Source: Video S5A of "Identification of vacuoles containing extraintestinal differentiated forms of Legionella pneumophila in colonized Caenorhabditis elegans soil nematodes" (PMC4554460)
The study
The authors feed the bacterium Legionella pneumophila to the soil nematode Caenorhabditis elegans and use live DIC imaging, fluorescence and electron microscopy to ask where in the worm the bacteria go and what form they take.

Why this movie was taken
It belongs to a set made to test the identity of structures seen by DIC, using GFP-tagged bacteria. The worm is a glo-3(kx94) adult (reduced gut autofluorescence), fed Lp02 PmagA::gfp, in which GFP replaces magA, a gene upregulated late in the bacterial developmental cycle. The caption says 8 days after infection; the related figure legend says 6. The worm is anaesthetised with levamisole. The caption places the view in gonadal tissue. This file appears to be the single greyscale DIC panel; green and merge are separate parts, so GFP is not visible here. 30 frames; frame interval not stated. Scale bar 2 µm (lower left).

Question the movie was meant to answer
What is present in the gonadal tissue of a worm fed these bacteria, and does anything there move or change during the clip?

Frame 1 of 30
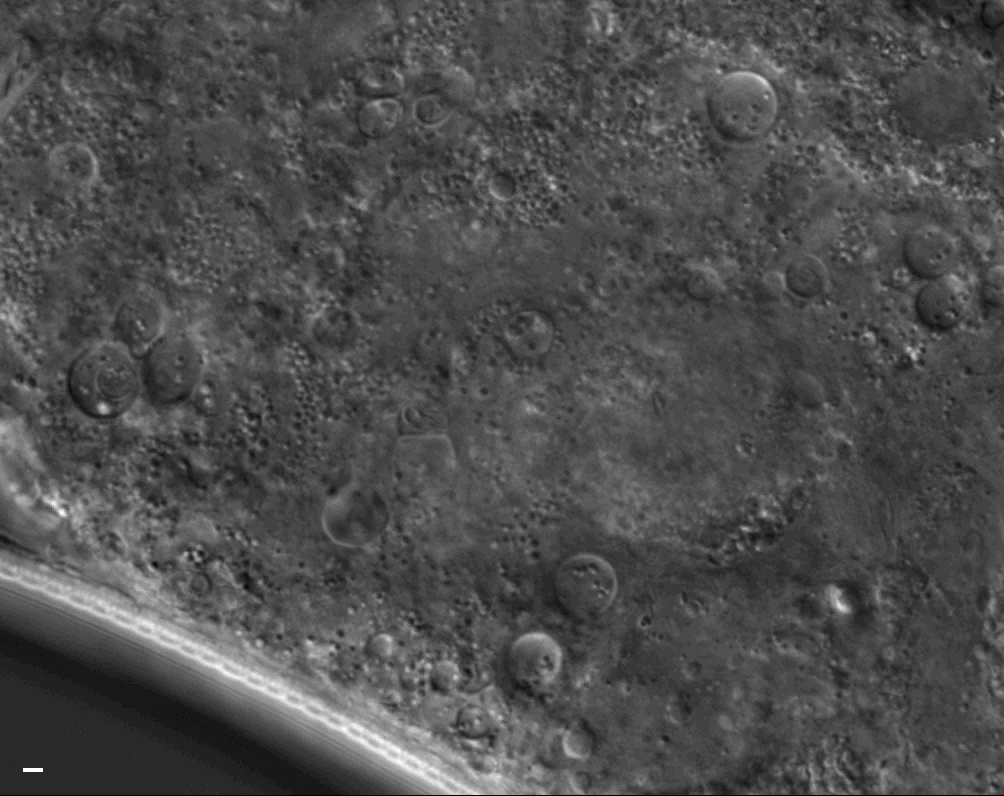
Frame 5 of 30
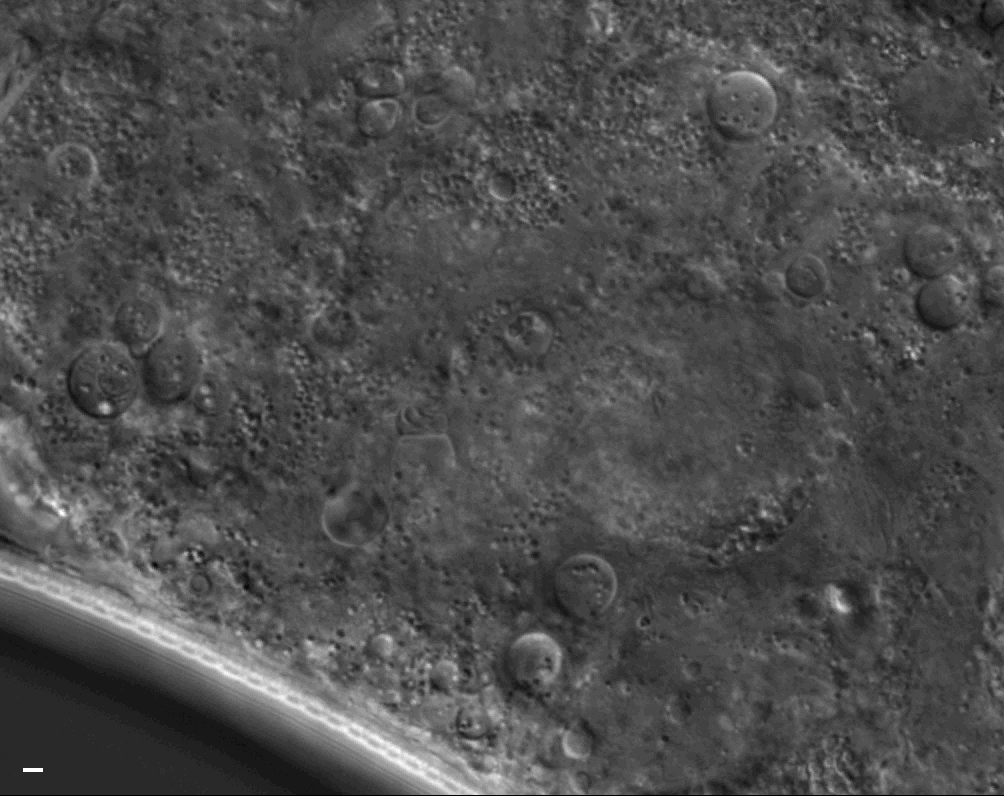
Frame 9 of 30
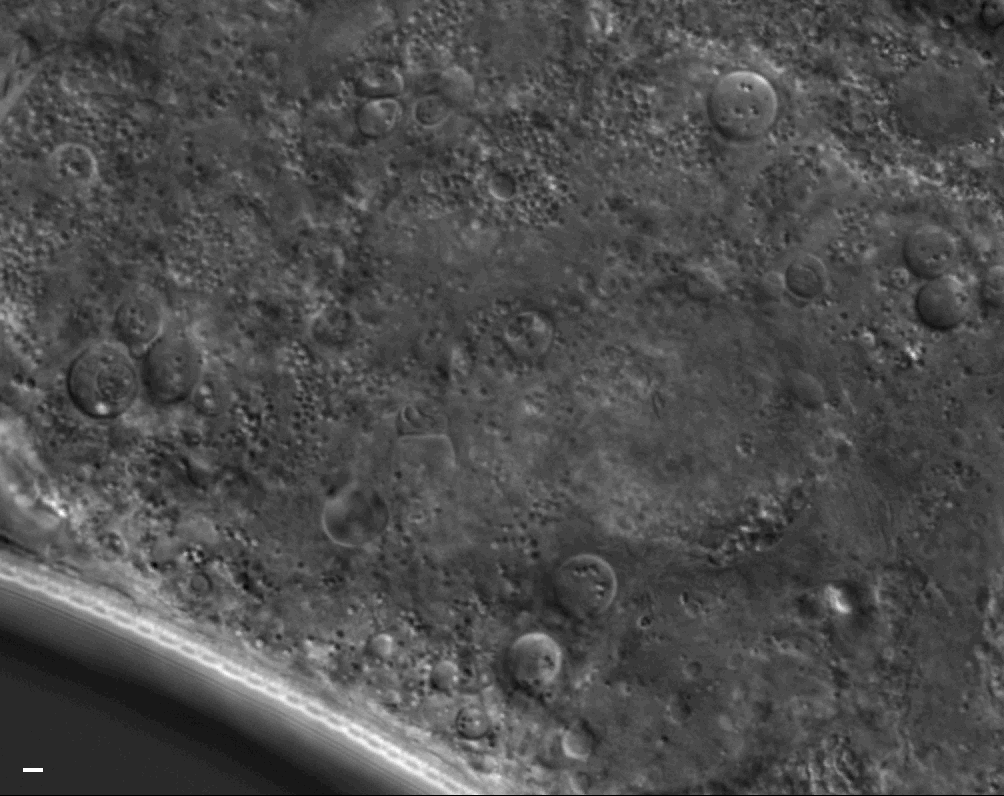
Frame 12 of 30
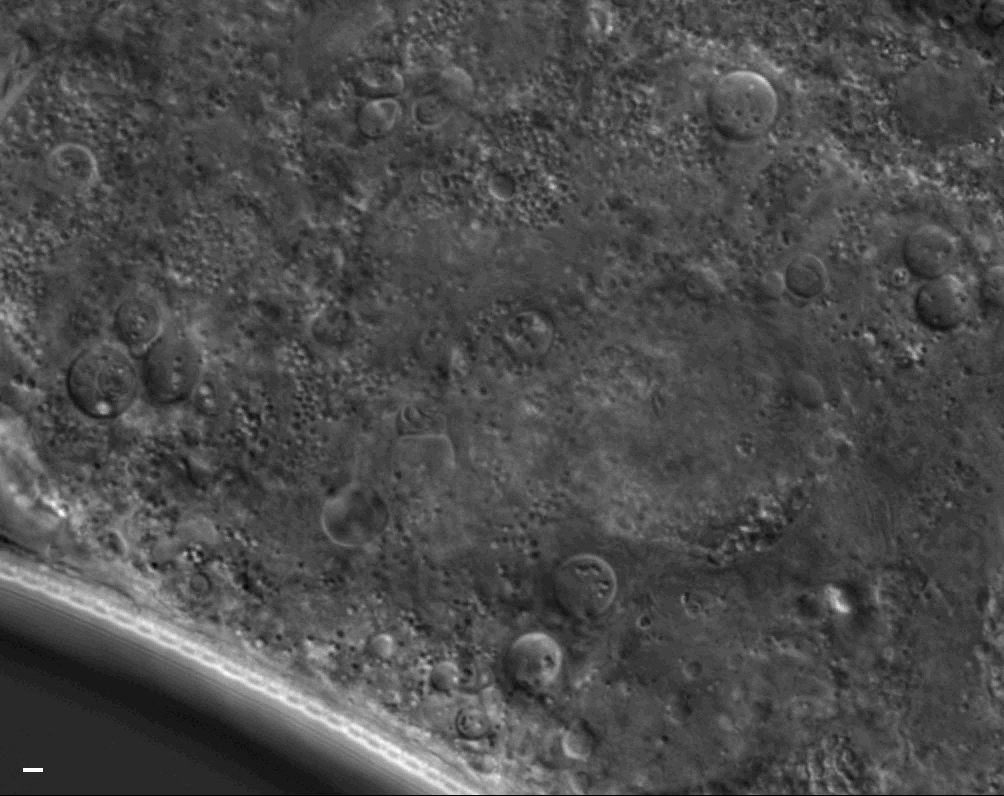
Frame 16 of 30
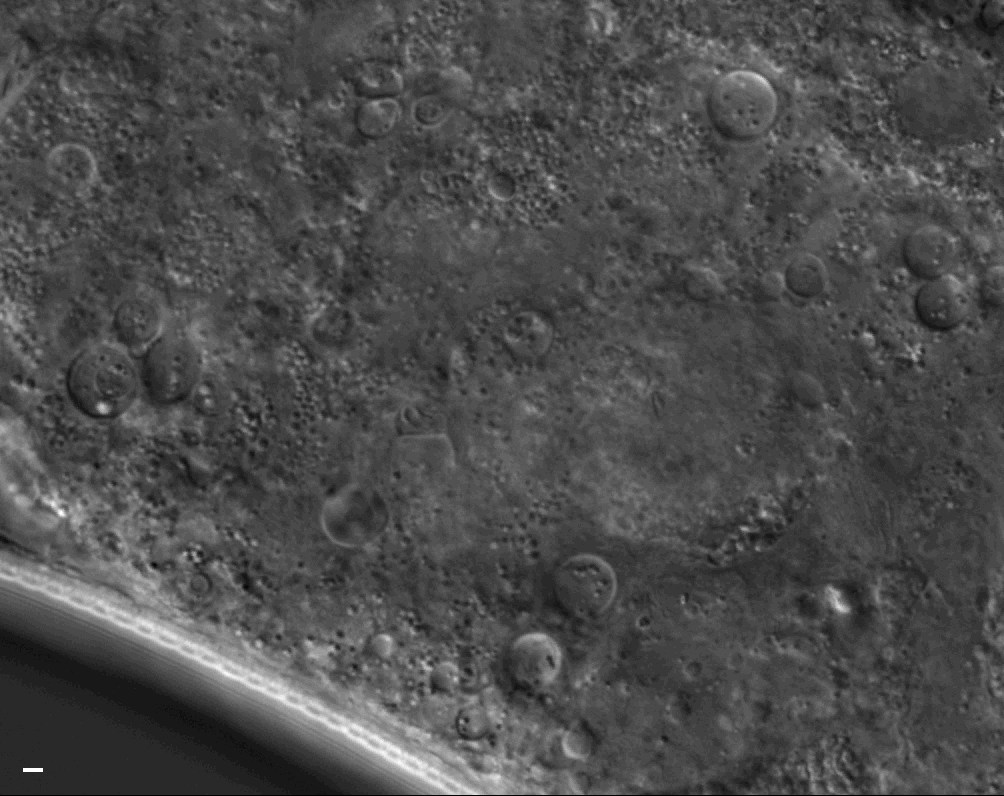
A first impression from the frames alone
Particles rearrange in a patch without a visible enclosing membrane. From the notes: granules rearrange over about 10 µm with no sharp outline, while similar granules nearby stay locked; at contact-sheet scale I can see the patch but cannot follow its granules. The companion clip reportedly shows PmagA::gfp signal in part of it. Inference: locally liquefied cytoplasm, a thin-walled compartment in another plane, or a spread of bacteria after a vacuole broke down earlier. No rupture is seen. Bacteria outside a vacuole would be notable for Legionella, which normally replicates within one.

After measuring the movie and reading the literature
Partly glowing patch shuffles without a visible wall
In one worm fed Legionella, one patch about 8 by 10 micrometres slowly reshuffles its grains with no wall in view, and its most mobile parts tend to glow in the green bacterial-reporter channel, but whether it has a wall out of focus, lies in fluid between organs, or holds loose bacteria could not be tested.

Two deciding tests cannot be run on these files: a membrane marker in depth, and a same-age uninfected worm to show that the green is bacterial. What follows concerns one patch in one worm.

The first reader was right about the motion. Between the large vacuole and the nearby pair, grains rearrange over about 8 by 10 µm. The patch changes more than four of four static granule fields, by 2.4 to 8 times, despite weaker contrast. Over 25 frames its correlation falls to 0.55, against 0.96 in granules to its right. Local sliding recovers little of the match. Whole-frame drift and repeated frames are excluded. A small depth change is not: contrast shifts by up to 7%, and green signal rises in the patch while falling in a ring elsewhere.

The motion is gradual, whereas contents of the large vacuole change mostly within one frame. This suggests crowding or a stiffer medium; that cause is untested. No rim is seen by eye.

Within the patch, mobile and green pixels coincide, with rank correlation 0.75 at essentially the best of 441 shifts. This favours green particles taking part. But green does not mark motion generally: a green ring and the gut-like area are static, and green pixels in the patch change less than the DIC texture. Three other unwalled fields move, two almost without green. Host granules therefore suffice for some of the motion.

A missing outline is not a missing membrane. The green footprint overlaps by 0.76 between frames 10-14 and 26-30, though only 20 of 42 µm² is covered throughout. The authors explain unseen vacuoles by focal planes in Fig 3B, and their EM shows tight vacuoles. I put an out-of-focus or low-contrast bacterial compartment first at 45%, body-cavity fluid at 22%, degenerating host tissue at 18%, bacteria free in cytoplasm at 12%, and artefact at 3%. Video S2 gives the fluid idea only partial support: one of two pseudocoelom areas decays steadily. Yolk patches there are known in older worms. No rupture occurs in 30 frames.

The full finding repeats in none of three other-worm movies, none of which carries GFP. The source paper reports moving, partly green bacteria in vacuoles, but not this patch in the parts read. Vacuole disruption is known for Legionella in macrophages. What is new is small: one slow, partly green, unwalled patch of unknown compartment.

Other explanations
(1) Extracellular pocket (pseudocoelomic fluid or yolk) between gut and gonad: about 22%. For: borders a bright area with a nucleus-like disc that looks like gut (inference); 1 of 2 sampled S2 pseudocoelom areas shows steady slow decay; pseudocoelomic yolk patches grow in post-reproductive worms. Against: no pocket edge traced, the other S2 area does not decay steadily, and the caption places the view in gonad.
(2) Degenerating or liquefied host tissue with granules, with or without autofluorescent debris: about 18%. For: three other mobile fields, two almost GFP-free; diffuse nucleus-sparing green in gut-like cytoplasm; no same-age uninfected control. Against: discrete GFP spots tied to mobility here; glo-3 reduces gut autofluorescence (Fig S2).
(3) Bacteria free in host cytoplasm after vacuole breakdown: about 12%. For: no rim, dispersed green spots, motion slower than in vacuoles. Against: 0 ruptures in 30 frames, no sustained spread after frame 10, no host-cell or cytosol marker; the source EM I viewed shows tight vacuoles.
(4) Drift, focus or noise alone: about 3%. Neighbouring granules pass as static, though a small local depth change is not excluded.

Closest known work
Nearest, opened: PMC4554460 (source). Same: worm, reporter, partly GFP-positive moving particles, out-of-focus vacuoles as explanation. Left as new: one patch where mobility and GFP coincide without a visible rim, and its slower motion than vacuole contents.
Opened passages: PMC7154685, SdhA loss disrupts the Legionella vacuole and exposes bacteria to macrophage cytosol; differs in host, mutant and direct cytosol staining. 
Opened passages: PMC12960579, review covering GBP-driven vacuole destabilisation in macrophages; no nematode case in the passages seen. 
Opened passages: PMC9649609, yolk patches and large yolk vesicles in ageing C. elegans; fixed EM, no infection or motion. 
Abstract only: PMC10653807, GBP1 and rupture of the Legionella vacuole. 
Escape into cytoplasm late in amoeba or macrophage infection is recalled from memory; the search did not find that paper, so it is only a lead.

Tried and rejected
Whole-frame drift, brightness step and repeated frames; simple sliding; chance GFP overlap, 441 shifts. Dropped claims: early GFP growth (clipped floor); uniqueness (3 other mobile fields); GFP marks motion in general (static GFP ring and gut); S2 as a full repeat (1 of 2 areas); S6 as negative control (tissue moves). First version corrected: 3, not 4, large spot displacements; contrast change up to 7%, not 6%. A check was empty.

